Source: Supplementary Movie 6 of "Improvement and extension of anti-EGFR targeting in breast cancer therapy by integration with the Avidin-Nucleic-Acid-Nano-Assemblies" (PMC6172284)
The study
The authors build protein nanoparticles (ANANAS, about 120 nm, made of avidin assembled on nucleic acid), attach cetuximab, an antibody against the EGF receptor, and load them with a dye or the drug doxorubicin. They compare these with drug or dye attached directly to the antibody, in cultured cells and in mice.

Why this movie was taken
It follows the drug-loaded version in living MDA-MB-231 cells, a human breast cancer line with high EGF receptor levels. Doxorubicin is attached through an acid-sensitive hydrazone bond. Cells were exposed to the particles (about 35 µg/mL) for 1 h at 37 °C in a flow chamber, then kept under gentle flow to remove unbound particles. Red is doxorubicin fluorescence; blue is Hoechst, marking nuclei. Left panel: red and blue over phase contrast; right panel: the same field, red only. Widefield, 60x objective, one frame every 6 min; printed clock 60 to 414 min. Scale bar 20 µm.

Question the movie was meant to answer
Where in the cells is the doxorubicin signal, and does its distribution change over time?

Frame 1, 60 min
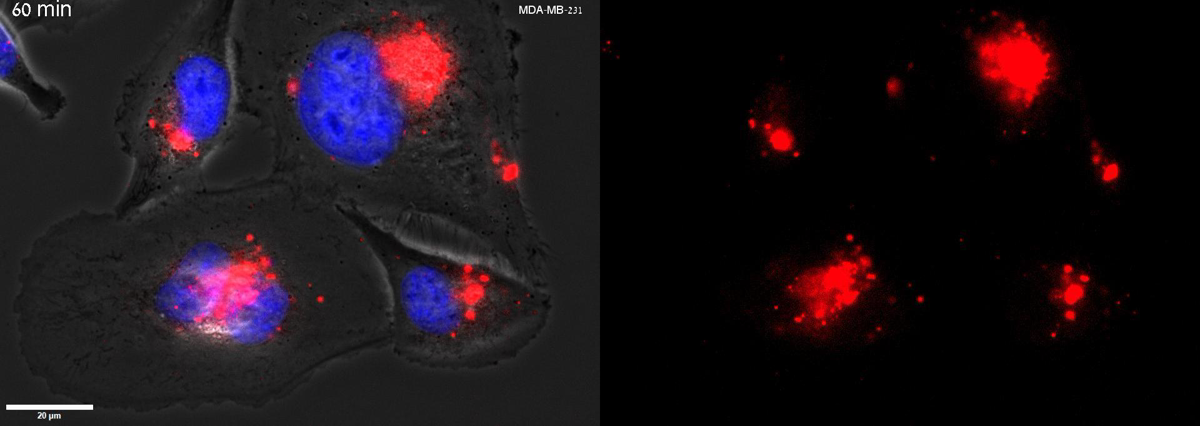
These breast cancer cells carry many EGF receptors, which the cetuximab on each nanoparticle is meant to grip. Receptor-bound cargo of this kind is typically internalised, passed through early and late endosomes, and carried by dynein along microtubules toward lysosomes near the nucleus. Falling pH along that route should break the hydrazone bond and free doxorubicin, which can then cross membranes, intercalate into DNA and block topoisomerase II. The experiment asks whether drug stays in vesicles or moves on to the nucleus.

As the 1 h exposure ends, uptake is already well advanced: the well-spread, attached cells hold doxorubicin in discrete puncta and dense clusters beside their nuclei, as expected for late endosomes and lysosomes, though no marker here identifies the compartment. The largest cell has packed most of its load into one juxtanuclear mass, while another deposit near its margin may be surface-bound or newly internalised. Its nucleus shows no clear doxorubicin signal away from that mass. In the cell with a lobed or multiple nucleus, drug overlaps the DNA, but widefield cannot tell vesicles above or below it from drug inside. Fluorescence also does not distinguish attached from released drug, and DNA binding quenches doxorubicin, so a dark nucleus may still contain some.

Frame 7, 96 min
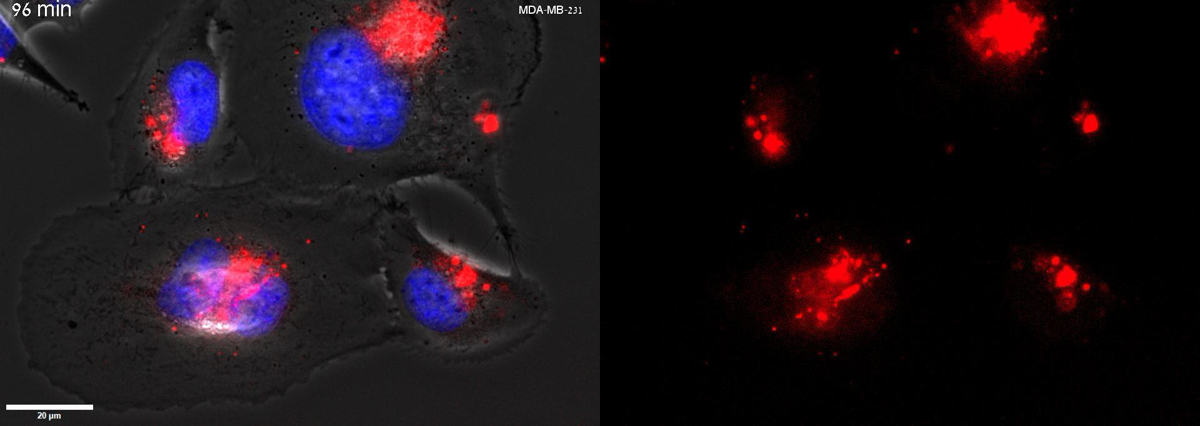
The cells keep doxorubicin mainly in perinuclear vesicles while they rearrange their edges around that cargo. The largest cell draws away from its small neighbour, opening a gap, and its nucleus and dense drug mass shift the same way, the mass farther. Its marginal deposit advances steadily about 12 µm in 36 min, roughly 0.3 µm/min. Dynein typically moves vesicles at around 1 µm/s in short runs, so the deposit is more probably carried by actomyosin-driven retraction or cortical flow. Whether it is inside or on the membrane remains open.

Smaller puncta change position between frames, consistent with vesicle traffic, and the small neighbour now holds a ring-like vesicle, possibly an enlarged endolysosome, though defocus can also make rings. In the cell with the lobed nucleus, faint diffuse signal surrounds the puncta more clearly than before. This could be early drug release or out-of-focus vesicles; no nucleus yet shows convincing filling.

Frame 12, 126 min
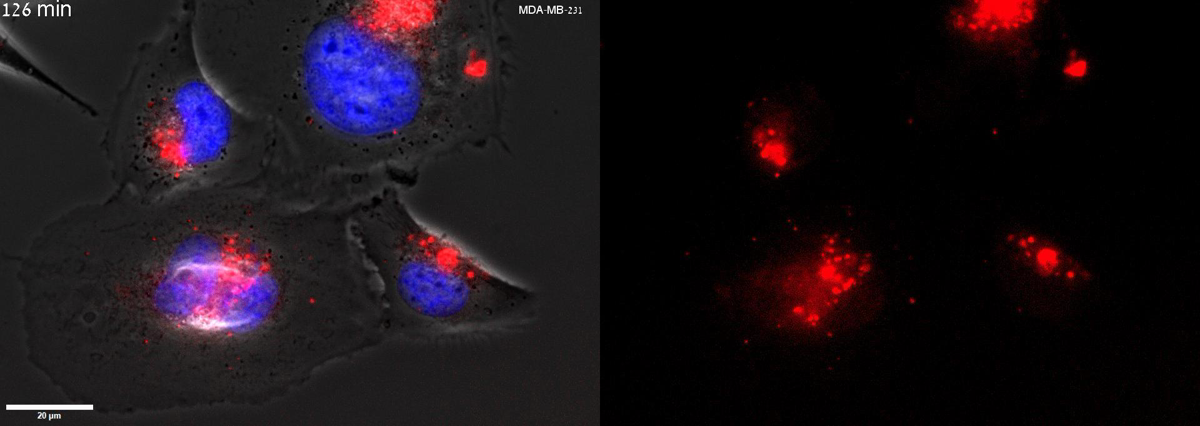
The drug stays mainly in perinuclear vesicles while the largest cell completes its detachment from its small neighbour. Its thin bridging process lets go by about 108 min, and the lower margin gathers into an irregular, ruffled border. The marginal deposit travels another 12 µm or so in 30 min, moving with that retracting side and closing on the juxtanuclear mass, which supports actomyosin-driven carriage.

Vesicles also reorganise: the upper small cell compacts scattered puncta beside its nucleus, and the neighbour's ring disappears as a separate structure next to a large bright vesicle. Fusion could explain this, but so could overlap.

In the cell with the lobed nucleus, the clustered puncta become easier to separate and the diffuse haze spreads wider around the nuclear lobes. Some acid-released drug may be leaking out, although out-of-focus vesicles would look similar. Both small cells show only a very faint nuclear-region haze, too weak to establish nuclear entry.

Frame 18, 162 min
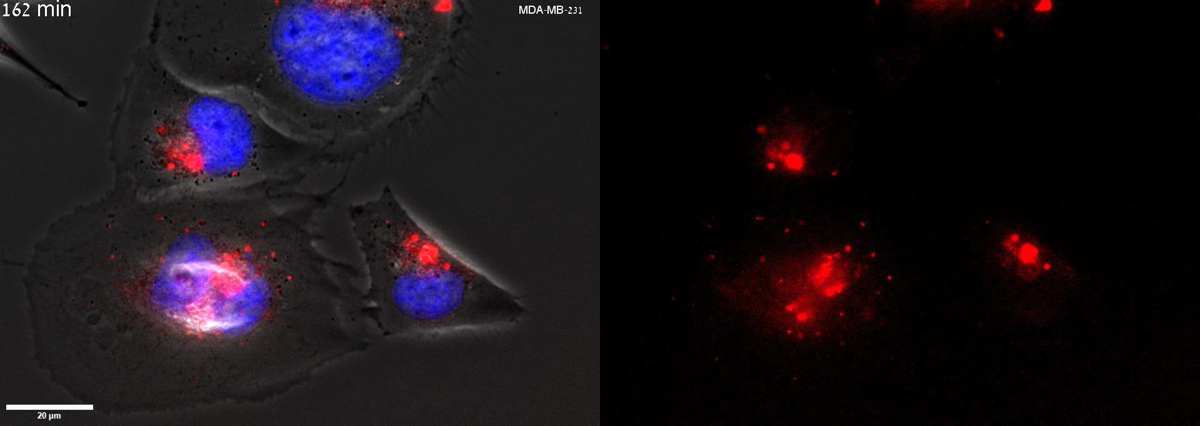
The cells keep concentrating doxorubicin in fewer, larger perinuclear bodies, as late endosomes and lysosomes do when they cluster and fuse. In the lobed-nucleus cell, crowded puncta give way to two or three bulky bodies, clearest from 150 min, while small vesicles remain scattered around them. The upper small cell's cluster likewise resolves into rounded bodies. Overlap or focus drift could contribute, since widefield does not show fusion directly. A faint ring lies beside the right small cell's large vesicle again from 150 min, so its absence at 126 min is weak evidence for fusion.

The largest cell continues retreating, leaving fine radial strands at its margin, probably retraction fibres still attached to the substrate. Its marginal deposit travels about 16 µm and its nucleus about 9 µm. The juxtanuclear mass mostly leaves the field, so its lost signal is not drug loss.

The lobed-nucleus cell is contracting too: both margins draw in and its width falls by about 5 µm from 132 min, opening a gap beside the right small cell. A phase-bright rim arches over its centre, which suggests that the cell body thickens there.

Haze persists around the nuclear lobes without clearly increasing, and no nucleus shows convincing filling.

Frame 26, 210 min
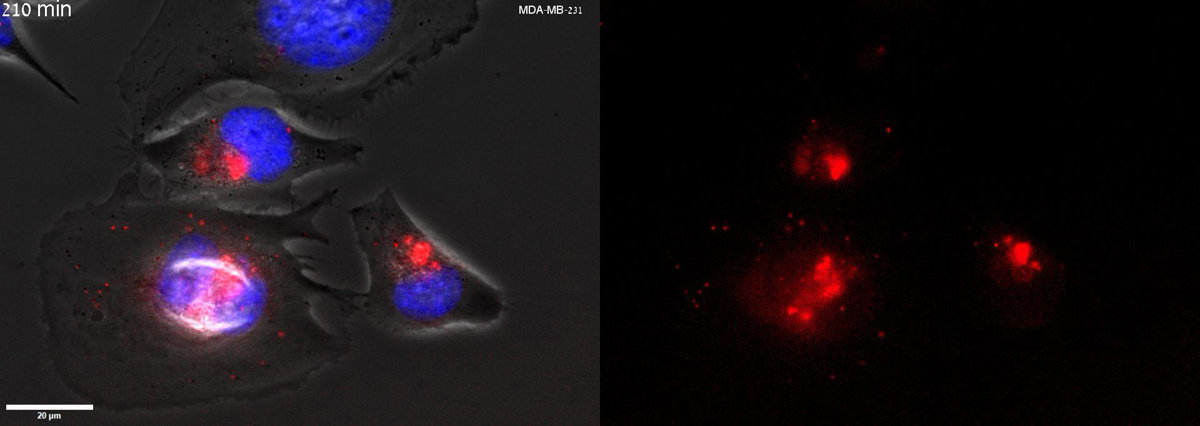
The upper small cell polarises while still carrying its drug load. As its neighbours' margins separate from it, it narrows into a spindle with a process on the side away from the drug cluster, and its nucleus shifts roughly 9 µm that way, probably pulled or pushed by actomyosin. The cargo travels along: vesicles condense into one large body seated in the nuclear indentation, where the microtubule-organising centre often lies. Beside it, rounded bodies that were sharp at 198 min become a softer-edged patch by 204 min. A change this quick in the same place is probably vesicles moving out of focus rather than drug spreading.

In the lobed-nucleus cell, more small puncta now occupy the outer cytoplasm, about twice as many on its outer side as at 132 min. This suggests vesicle traffic is not only inward, although late-arriving endosomes could also account for them. The cell keeps contracting, losing another 7 µm or so of width, and the right small cell's tail also pulls in by several micrometres.

Haze persists over the lobed nucleus, and the right cell's nuclear-region signal stays very faint. Doxorubicin remains predominantly vesicular, without convincing nuclear filling.

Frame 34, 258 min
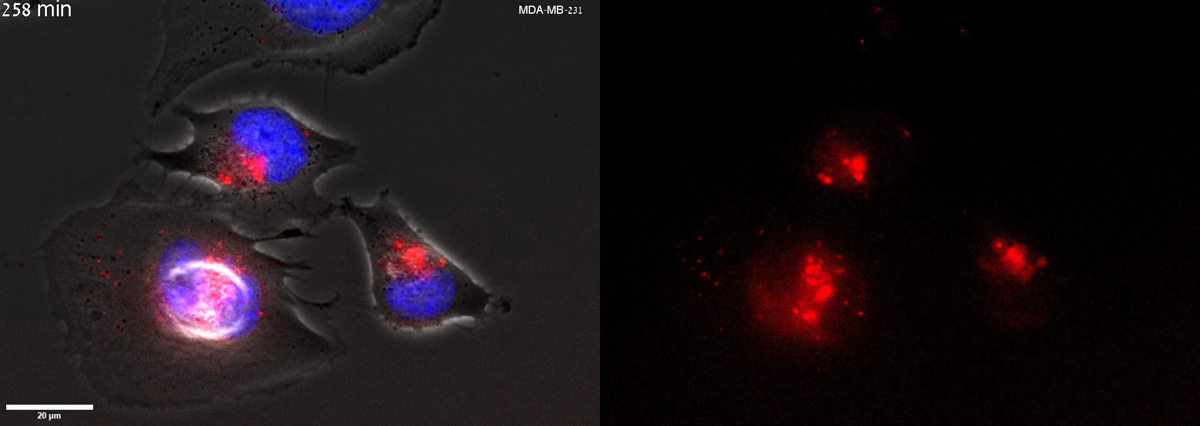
The drug stays mainly in perinuclear vesicles while the cells exchange contacts around it. In the upper small cell, the soft-edged patch sharpens by 216–228 min into two distinct bodies, as vesicles coming back into focus would, and they sit together as one elongated body by 252 min. The pairing could be docking, fusion or overlap. The main body stays seated in the nuclear indentation.

As the largest cell retreats, trailing fine retraction fibres, the upper small cell loses its neighbour on that side and its edges bow inward, as margins under actomyosin tension do between adhesions. Its opposite margin spreads and meets the right small cell's tip by about 252 min.

The lobed-nucleus cell narrows by another 8 µm or so and its nuclear lobes crowd together. Its bulky drug bodies look more fragmented by 258 min, so clustering is probably dynamic rather than steady fusion. Diffuse signal over its nuclear region rises by roughly a quarter between 204 and 252 min. The haze coincides with the phase-bright, probably thickening cell centre, where out-of-focus vesicles would add up, so drug release is possible but not shown. No nucleus shows convincing filling.

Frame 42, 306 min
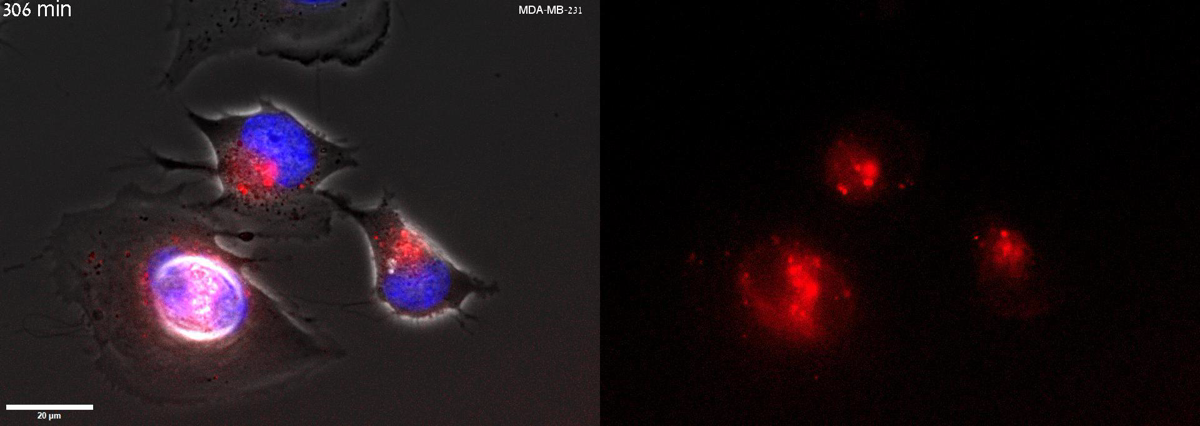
The cells still hold most doxorubicin in perinuclear bodies, but diffuse signal grows around them in two cells. In the upper small cell, total signal climbs by about a fifth and a broad haze spreads around the main body while its nucleus keeps its size. Its washed medium should supply little new drug, so dequenching of released drug or spreading from saturated vesicles could explain this; thickening is also possible. Haze over the lobed nucleus broadens and strengthens too, although background outside the cells rises and that cell narrows by another 8 µm, stacking more vesicles in the light path.

The lobed-nucleus cell also redistributes its smaller carriers. Puncta in its outer cytoplasm fall from about a dozen at 288 min to about four at 306 min, clustered near the margin, while more dot the nuclear rim. Inward transport, perhaps by dynein, would fit, but the narrowing cell margin and focus could also contribute, and individual puncta cannot be followed at 6 min spacing.

The right small cell's compact cargo loosens into separate bodies extending toward its tip by 306 min, supporting reversible clustering. Its faint nuclear-region signal does not clearly strengthen.

Tension still shapes the margins: the largest cell's nucleus has almost left the field, and the upper small cell's edges bow further inward between thin processes.

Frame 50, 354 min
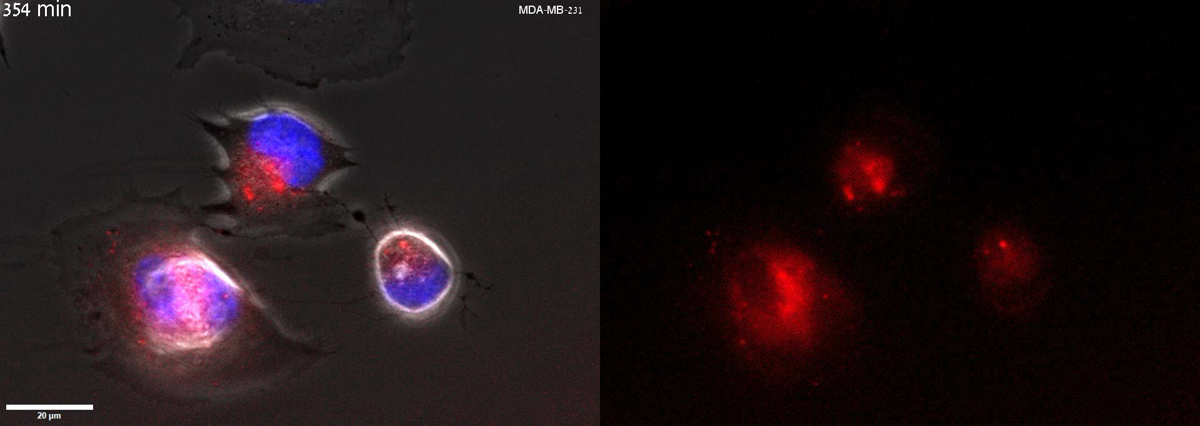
The right small cell rounds up, pulling cortex and cytoplasm off its adhesions. Its compact drug body already fades sharply at 312 min, partly with a brief focus change, before the tip and tail shorten from about 324 min. By 348–354 min it is a phase-bright sphere, leaving retraction fibres and a beaded thread toward the upper small cell. Its total signal falls only slightly while the bright share shrinks and the diffuse share grows, so drug is mostly redistributed or blurred rather than lost. Rounding lifts vesicles out of focus, so this is not proof of release. Mitotic entry, adhesion loss and stress could all cause rounding; Hoechst shows neither condensed chromosomes nor fragmentation. A cell in the paper's drug-free particle movie also rounds, so doxorubicin is not required.

The upper small cell's haze keeps widening until about 348 min.

The lobed-nucleus cell continues to narrow, and one flank retracts onto the nuclear region as a straight, phase-bright edge by about 342 min. Its arched rim breaks up at the same time, so the cell centre changes shape. Its drug bodies blur into broad haze, still brightest between the lobes; nuclear filling is not established. Outer puncta stay few, which leaves inward transport possible.

The largest cell stops retreating and spreads a lamella back about 5 µm.

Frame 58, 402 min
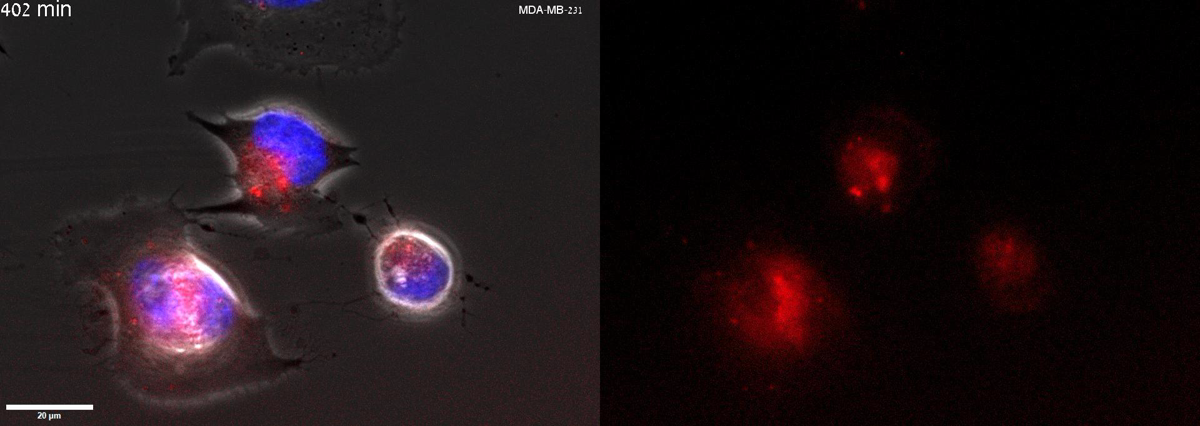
The cells keep their drug in perinuclear bodies while adhesion and tension reshape them. The right small cell stays a smooth sphere for about 50 min, tethered by retraction fibres. Its Hoechst signal remains one compact mass and never resolves into condensed chromosomes or a metaphase plate, making mitosis less likely. Without blebbing or nuclear fragmentation, apoptosis is unsupported too, so adhesion loss or stress fits better. Its brightest punctum dims after 360 min, leaving a few fine puncta within weak diffuse signal, and its total falls by roughly a tenth; defocus, bleaching or drug leaving the cell could explain this.

The lobed-nucleus cell contracts further, to less than half its width at 132 min. Its tail draws in several micrometres, leaving fibres, and its outer flank becomes a concave, phase-bright edge from about 372–384 min, opposite the flank that straightened earlier, probably actomyosin pulling between adhesions. Drug stays brightest between its nuclear lobes, with one lobe darker than its surroundings, but the haze has stopped growing and the brightest area shrinks.

In the upper small cell, total signal levels off. Faint signal rims the nuclear side of the cell around a darker nucleus, arguing against strong filling, though DNA quenching could hide some drug. The largest cell moves back, returning its nucleus and some puncta to view.

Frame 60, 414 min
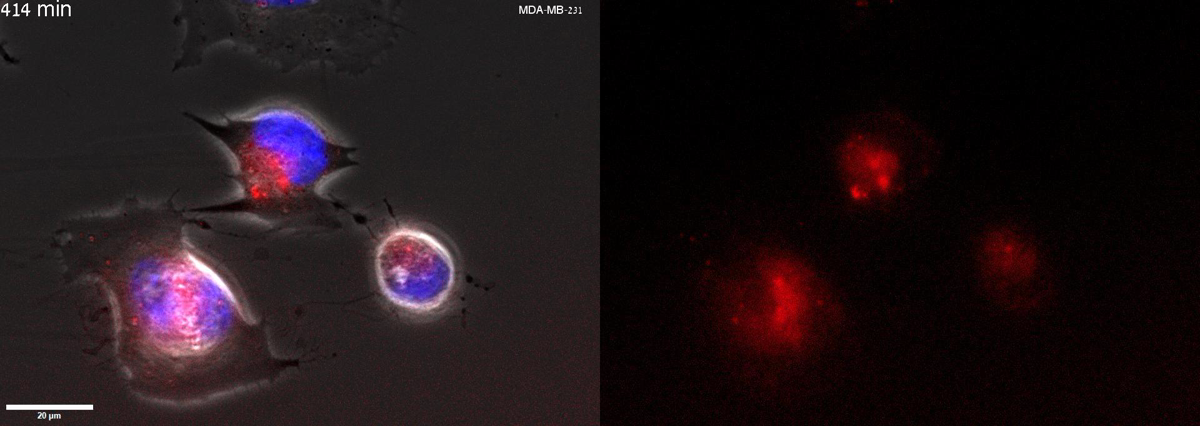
The drug stays perinuclear in these last 12 min, but the lobed-nucleus cell keeps contracting and its signal dims. Its concave edge lengthens as the adjoining lamella draws in, leaving fibres. Drug is still brightest between the lobes, but the brightest area shrinks by about 15%. Defocus, bleaching or drug leaving dense vesicles could each do this. In the upper small cell, the main cargo stays beside the nuclear indentation. A small body near its lower process is gone by 408 min, and a neighbouring bright body lengthens, then looks like separate spots again at 414 min, as docking vesicles or a focus change would produce. The rounded cell remains a tethered sphere without blebs or fragmented DNA and still shows a few fine puncta, mostly beside the nucleus.

Across the movie, doxorubicin stays mainly perinuclear, probably in endolysosomes, while diffuse signal grows around the bodies. Slow hydrazone cleavage could explain this retention: another drug attached to ANANAS by a hydrazone was under 6% released after 24 h at pH 4 [PMC9776960]. Doxorubicin, a weak base, is also trapped in acidic lysosomes [PMC4359223]. Nuclear filling is never clearly seen, but quenching and widefield blur mean some delivery to DNA cannot be excluded.

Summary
Cetuximab-bearing nanoparticles are meant to bind EGF receptors and ride the endocytic route toward acidic compartments, where the hydrazone bond should release doxorubicin. Uptake was already advanced at 60 min: cells held puncta and dense juxtanuclear clusters, probably late endosomes and lysosomes, though nothing here labels them. From about 96–126 min, diffuse signal surrounded the puncta in the lobed-nucleus cell. Between 126 and 258 min, vesicles gathered into bulky bodies and separated again, so clustering looks reversible, while puncta in the outer cytoplasm rose to about a dozen, then fell by half or more between 288 and 306 min. From about 230–250 min the haze grew again in the lobed-nucleus cell and began to spread in the upper small cell, levelling off near 350 min. By 354–414 min large discrete bodies were fewer, but signal stayed concentrated beside or between nuclei.

Adhesion changed meanwhile. The largest cell detached from its small neighbour by about 108 min and retreated, carrying most of its drug out of view, then partly returned. The lobed-nucleus cell contracted steadily from about 130 min, from roughly 75 µm across to under 35 µm. The upper small cell narrowed between tensed margins, and the right small cell rounded at 324–354 min.

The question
The movie answers this partly. Doxorubicin lies mainly in perinuclear vesicles throughout, clearest at 60 and 126 min. Its distribution does change: compact bodies give way to broader diffuse signal around them (compare 60 with 258, 354 and 414 min). The upper small cell is the best case, because its displayed signal rises by about half from 228 to 348 min while its nucleus keeps its size and its particles had been washed away. That fits release and dequenching, but saturated early frames, thickening, defocus and rising background could contribute. In the lobed-nucleus cell the haze grows while the cell contracts, so stacked vesicles explain it equally well. No nucleus clearly fills with drug. Faint signal over the small nuclei does rise, but it stays at or below the surrounding cytoplasm and is comparable to the background rise. Quenching and widefield blur mean some nuclear delivery cannot be excluded, although free doxorubicin gives a strongly rising nuclear signal within 150 min in HeLa cells [PMC3445590]. Only four main cells were followed, and one largely left the field.

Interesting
First, the right small cell stays a tethered sphere for about an hour without a metaphase plate, blebs or fragmented DNA. The rounding is certain; its cause is not. In the paper's movie of drug-free, dye-labelled particles, an MDA-MB-231 cell also rounds its body at about 306–342 min and partly re-spreads by 414 min, so drug is not required. Receptor blockade, flow or light damage are shared by both movies. Unlit controls, particles without antibody and caspase and mitotic markers would separate these.

Second, three cells lose contacts and become more contracted, which could reflect rising actomyosin tension or failing adhesions. I am confident of the shape change, but not that drug causes it. Traction-force imaging, with and without a ROCK inhibitor and in drug-free controls, would test this.

Third, the cell with a lobed or multiple nucleus shows a phase-bright rim over its centre, prominent at 126–330 min, which breaks up at about 336–342 min. Its lobes crowd together as its margins draw in, so a thick dome is most likely, though a large vacuole or an engulfed cell remains possible. Confocal stacks with membrane, nuclear-envelope and LAMP1 markers would distinguish them and show whether the haze there is vesicular.

